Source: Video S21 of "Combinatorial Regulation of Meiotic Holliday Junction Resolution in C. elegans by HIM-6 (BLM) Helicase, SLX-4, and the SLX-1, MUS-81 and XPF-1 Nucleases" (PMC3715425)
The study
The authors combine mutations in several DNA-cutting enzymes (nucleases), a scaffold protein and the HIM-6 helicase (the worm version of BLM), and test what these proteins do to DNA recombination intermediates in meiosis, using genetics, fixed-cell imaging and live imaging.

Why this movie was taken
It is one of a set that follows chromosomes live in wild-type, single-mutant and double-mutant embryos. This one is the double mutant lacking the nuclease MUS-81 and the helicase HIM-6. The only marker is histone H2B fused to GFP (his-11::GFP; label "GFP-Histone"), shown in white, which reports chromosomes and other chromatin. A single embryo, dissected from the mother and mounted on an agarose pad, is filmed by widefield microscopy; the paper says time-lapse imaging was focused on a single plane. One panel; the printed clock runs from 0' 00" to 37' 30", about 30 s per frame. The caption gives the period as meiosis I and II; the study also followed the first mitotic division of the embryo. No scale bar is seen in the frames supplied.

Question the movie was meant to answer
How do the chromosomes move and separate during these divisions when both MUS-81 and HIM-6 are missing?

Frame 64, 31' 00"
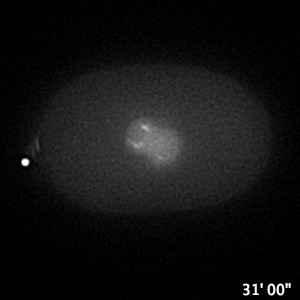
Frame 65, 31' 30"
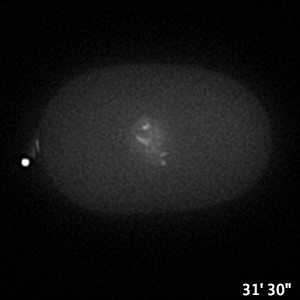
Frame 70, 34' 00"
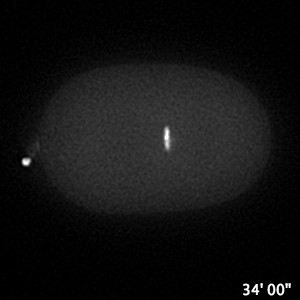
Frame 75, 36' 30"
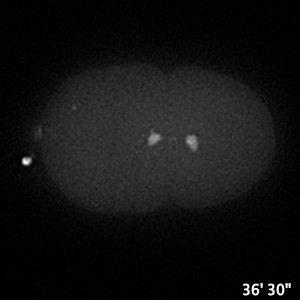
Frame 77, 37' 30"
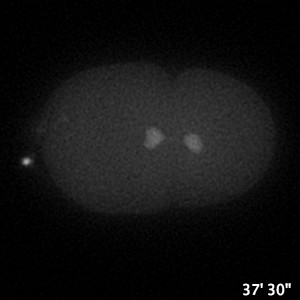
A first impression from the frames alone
First-mitosis chromatin thread, with the sister sets barely separating further after the furrow forms. Seen: faint material lies between the sets at 35' 00", is a thread with about two beads at 36' 00", and is fragmentary at 36' 30". The anterior set tapers toward its partner. Separation rises quickly to about 7-8 um (assuming a 50 um egg) by 36' 00"-36' 30", then hardly changes by 37' 30" while the sets decondense and the furrow deepens. Established: zygotic anaphase B in wild type normally continues to elongate the spindle strongly. Inference: a DNA link may mechanically limit elongation, so nuclei reform close to the furrow. The bead spacing could mark chromatin patches on an otherwise histone-poor DNA thread. The thread joins one side of the plate, not its whole width, which suggests one or a few chromosomes are linked.

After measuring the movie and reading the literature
DNA thread links nuclei; no tethering shown
In one worm embryo lacking two DNA-repair proteins, a faint chromatin thread joins the separating chromosome sets at the first division, as the authors reported, but the sets move apart much like those in five comparison embryos until the last half minute, so the movie does not show that the thread holds them back.

Whether the thread pulls on the nuclei cannot be tested here: there is one embryo of this genotype, one plane, no pole marker and no cutting experiment, and the wild-type movie ends before this embryo's flat interval. What can be tested is whether the thread exists and whether separation falls short.

The thread exists. In an embryo without MUS-81 and HIM-6, chromatin between the separating sets stands 9-13% above cytoplasm in 5 of 6 frames, within 2.5 pixels of the line joining their centres. No continuous thread appears in 0 of 5 comparison embryos (wild type, mus-81, him-6, mus-81;xpf-1, slx-1;xpf-1). A synthetic thread was recovered in 16 of 16 control frames, although it was mostly stronger than the real one, so thinner threads could have been missed. The beads are seen in one frame only.

Separation does not fall short for most of anaphase. With clocks aligned at 15 pixels, the sets are 37.7 pixels apart two minutes later, against 37.0 in wild type, 38.4 in mus-81 and 37.5 in him-6. At 2.5 minutes they are 39.8 apart, against 40.4, 41.6 and 40.2; slx-1;xpf-1, without a clear thread, is shorter at both times. The first reader's expectation of much longer wild-type separation at this stage is not met by the paper's own wild-type movie.

The end of the movie speaks the other way. The last 30 seconds are flat, while 5 of 5 other embryos gain 2-5 pixels in theirs; the last-minute gain is also the smallest of six. At three minutes this embryo is below all three movies that last that long, by only 0.4 pixels in one case. Nuclei are swelling and dimming, and tilt cannot be excluded, but him-6 dims similarly and keeps separating. A late, weak restraint stays possible at about 0.1-0.15.

The source paper already reports the bridge: citing this video and two others, it says of the first zygotic division that 'a modest level of chromatin bridge formation was visible'. Figure 6 covers meiosis only, and the supplementary tables add nothing on this. Hong 2018 asked the mechanical question: slx-4 bridges were barely visible and left nuclear distances unchanged, whereas losing LEM-3 as well slowed separation to 2.4 from 4.02 um per 100 s.

Seen: a thread in one embryo, and near-ordinary separation until the last half minute. Untested: the thread's origin, whether meiotic joint molecules, replication links or a fused chromosome, and any force through it. What is left as new is one distance curve with a flat final point.

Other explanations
1) The thread mechanically limits elongation, early or late: about 0.15. For: last-30 s and last-60 s gains below 5 of 5 movies; below 3 of 3 at +3.0 min. Against: in range through +2.5 min while the thread is visible; slx-1;xpf-1, with no clear thread, is shorter at +2.0 and +2.5 min and only 0.4 px longer at +3.0; slx-4 bridges leave distances unchanged.
2) Tilt, focus or shape change flattens the last point: about 0.5 as the cause of that point; not testable in one plane. For: the axis rocks between frames 72 and 74; nuclei swell and peak/cytoplasm falls from 3.49 to 2.10 in frames 74-77, the lowest of the six at the end. Against: three thresholds agree; him-6 dims similarly (2.32) yet gains 5.3 px in its last 30 s.
3) Thread is noise, ringing or out-of-focus light: below 0.05; the same measurement in 26 control frames gives at most 6.5% within 8 px of the axis, at a different offset each time.
4) Controls hide equal threads because of display scaling (100-3000 or 80-1500 against 100-600): about 0.1. The spike-in was recovered in 16 of 16 frames, but at 12.8-20.1% it was mostly stronger than main's 9-13%; thinner or out-of-plane threads could be missed.
5) Midzone histone background, not DNA: below 0.05; not seen in wild type, but no DNA dye was used.

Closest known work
Nearest: PMC3715425 (source, opened) reports bridges in the first zygotic division in this same movie; no separation measurement in the text read.
PMC5820297 (Hong 2018, LEM-3; opened): same stage, H2B imaging. slx-4 bridges barely visible with no apparent effect on distance between nuclei (3.77 against 4.02 um/100 s in wild type); lem-3;slx-4 has bridges and slowed separation (2.4 um/100 s). Bridge and 'bridge slows nuclei' are both in print; the genotype differs.
PMC6007928 (opened): bridges in meiotic divisions of slx-4 and lem-3;slx-4; meiotic, not first-mitotic.
PMC3715453 (opened): mus-81;him-6 gives about 100% embryonic lethality and chromosome breakage at diakinesis; no live first mitosis in the passages read.
PMC3715419 (opened): mus-81 and slx-1 show synthetic mitotic defects with him-6, from plate phenotypes.
PMC2770170 (opened): bridges at the premeiotic tip in him-18;him-6 and at meiosis I in him-18.
Left as new: only a distance curve for one mus-81;him-6 embryo with an unexplained flat last 30 s.

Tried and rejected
Noise explanation of the thread: rejected by off-axis flanks and 26 control frames. 'Controls simply lack sensitivity': a synthetic thread was recovered in 16 of 16 frames, with the limit that it was mostly stronger than main's. Threshold dependence of the separation curve: 0.3, 0.4 and 0.5 agree. Beads as stable patches: rejected as a claim (1 of 6 frames). Repeated or spliced frames: frame-to-frame differences steady at about 3 grey levels. Alignment limit: with 30 s frames the 15 px time is interpolated in him-6 and slightly extrapolated in main and mus-81. Not testable: pole distance, depth, recoil, a second embryo of this genotype.

